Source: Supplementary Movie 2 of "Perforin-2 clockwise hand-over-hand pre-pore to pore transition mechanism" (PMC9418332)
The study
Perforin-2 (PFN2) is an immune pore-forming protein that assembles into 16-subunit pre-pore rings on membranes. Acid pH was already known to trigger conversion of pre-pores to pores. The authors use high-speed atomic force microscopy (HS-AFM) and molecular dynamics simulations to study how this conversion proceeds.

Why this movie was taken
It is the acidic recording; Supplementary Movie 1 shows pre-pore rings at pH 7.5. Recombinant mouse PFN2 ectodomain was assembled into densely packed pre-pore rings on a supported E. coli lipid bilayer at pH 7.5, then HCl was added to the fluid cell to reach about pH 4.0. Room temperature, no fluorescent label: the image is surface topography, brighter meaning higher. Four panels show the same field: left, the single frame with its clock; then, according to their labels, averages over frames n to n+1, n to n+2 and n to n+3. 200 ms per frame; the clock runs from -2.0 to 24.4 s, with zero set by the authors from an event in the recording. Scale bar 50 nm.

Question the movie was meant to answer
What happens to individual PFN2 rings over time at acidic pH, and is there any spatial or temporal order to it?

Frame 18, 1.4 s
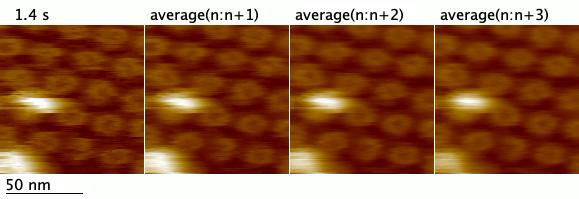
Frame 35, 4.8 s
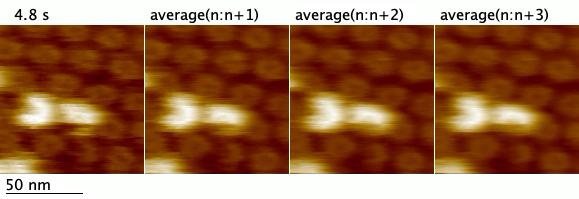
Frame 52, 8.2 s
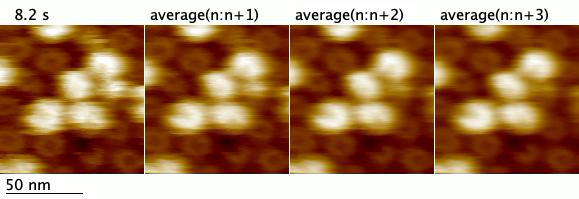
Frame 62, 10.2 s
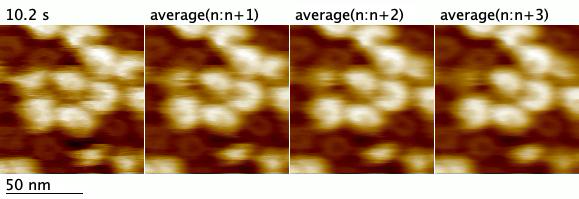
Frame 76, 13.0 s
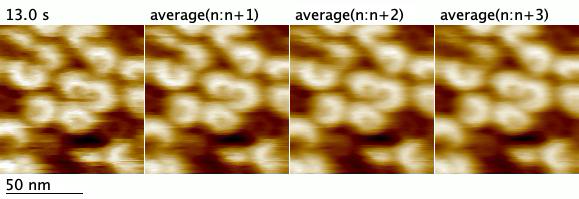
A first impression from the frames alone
Conversion runs around each ring in one rotational sense, clockwise as displayed, wherever it begins. Frames and notes: tall regions lengthen around the rim rather than appearing all at once, and every readable ring goes clockwise, including rings that start at the top, left, right or lower right. Known: streptolysin O has been reported to propagate both ways (PMC9884259), so one-way travel is not general among related pore formers. Inference: the subunit interface passes the change to only one side, either because a turned MACPF domain frees just one neighbour or because an opened ring has only one competent end. A chance run of one direction becomes unlikely with about ten rings, though a few were fast or smeared.

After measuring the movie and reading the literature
Most readable perforin-2 rings convert clockwise
In 9 of 13 perforin-2 rings measured, the acid-triggered change into a pore ran clockwise around the ring and in none clearly the other way, which is what the source paper's title already says.

Limits first. The tests that would settle this (reversed scan axes, rotated sample, blind scoring) cannot be run on this movie, and two simpler scores failed on real rings, some going against the claim.

Perforin-2 rings sit low on the membrane until acid makes their subunits rise into the pore form. The first reader saw the rise travel clockwise around every readable ring. I registered the single-frame panel, unwrapped 13 rings into height-versus-angle maps and compared clockwise, counterclockwise, two-way and simultaneous fronts. Nine of 13 favoured clockwise, none was clearly counterclockwise, four were undecided. Synthetic rings of known direction were assigned correctly. All 13 values together lean clockwise (p = 0.010), though a plain sign count of 9 against 4 would not be significant (p = 0.27). Across seven changes of radius, height clip and time window the nine stayed positive; four stayed above the null band every time, and one undecided ring slipped just past it on the counterclockwise side once. Of the reader's nine rings, seven hold and two (row above; below the cluster) are undecided, so 'every readable ring' is narrowed.

The clearest cases can be seen directly: the first ring goes top, right, bottom; the late ring does the same, and the lower-corner ring goes lower right, bottom, left, top. A scan artefact is unlikely because fronts move up, down and sideways yet share one rotational sense. Single rings often fit a two-way front as well, so the strength lies in the shared sign. The neutral-pH movie shows no conversion in the frames viewed.

The cause is not visible in the movie. The authors argue that the two faces freed by a break differ: in simulations the clockwise subunit fluctuates more, and they propose that a flipped MACPF domain disturbs its clockwise neighbour. But the asymmetry is present at pH 7 too, salt bridges are lost on both sides at pH 4, and reviewers questioned single runs. The interpretation is therefore partly supported.

The finding is not new. Clockwise propagation is the paper's title, is shown on this recording in Fig. 2, mapped in Fig. 5 and modelled in Fig. 7; Fig. 6 adds step times, not direction. Streptolysin O, by contrast, spreads either way about equally, so the reader's comparison is right, while the membrane attack complex assembles clockwise. What remains open is whether the undecided rings hide exceptions; nothing here shows that they do.

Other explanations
1. Mostly CW with some CCW or simultaneous rings, about 8%. For: four undecided rings, one of which reached -0.080 in one of seven variants. Against: none resembles the synthetic CCW rings.
2. Symmetric two-way spread as the rule, about 2%. For: in single rings a free-origin two-way fit is as good as or slightly better than CW (first ring 0.784 vs 0.797; upper right 0.726 vs 0.719; right of cluster 0.755 vs 0.744; ring above the arc 0.881 vs 0.875). Against: synthetic two-way rings centre on zero for CW minus CCW, while the 13 real values lean CW (p = 0.010). CW-dominant spread with some backward creep is not excluded.
3. Scan artefact, about 1%. Against: raster lag was in the synthetic null, and rings rise up, down and sideways while keeping one rotational sense. Scan reversal could not be tested.
4. Push from converted neighbours, about 1%. It should not give one rotational sense when neighbours lie on different sides; I did not measure this.

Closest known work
PMC9418332 (opened): same movie, same claim, same explanation. Nothing in the finding is left as new; my per-ring count with undecided rings is only an independent check.
PMC9884259 (passages read): streptolysin O by high-speed AFM; domino-like spread, mostly from a cut; CW 0.45, CCW 0.55, sometimes from both ends. Differs: no preferred sense.
PMC6502846 (passages read): membrane attack complex, unidirectional clockwise oligomerization; subunit addition rather than conversion of a pre-formed ring.
PMC9713709 (passages read): perforin-2 cryo-EM; cites the source for CW propagation and says its model implies it.

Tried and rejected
All went at least partly against the reading.
- Edge tracking at a low threshold passed the synthetic test but on real rings gave 4 clearly CW (right neighbour, upper right, right of cluster, ring above the arc), 1 at 72% (lower corner), two leaning CCW (row above 87%, below cluster 68% of centres), and left the first and late rings undecided although both are CW by eye.
- A half-rise-time centroid score called five rings CCW (first, row above, right of cluster, late; the top-edge and small ones were mixed, so four firmly), again including rings that are CW by eye; late flicker and drift probably reset crossing times. It was never validated on synthetic rings.
- The small lower ring looked CCW in the first kymograph; raw frames show a compact patch without a readable rim and the fit is undecided.
- A check was adopted after these failures, so it is not blind.
- Averaged panels were not used: the panel labelled n:n+1 matched frames n-1 and n better (mean difference 1.8 vs 7.7 at frame 41).

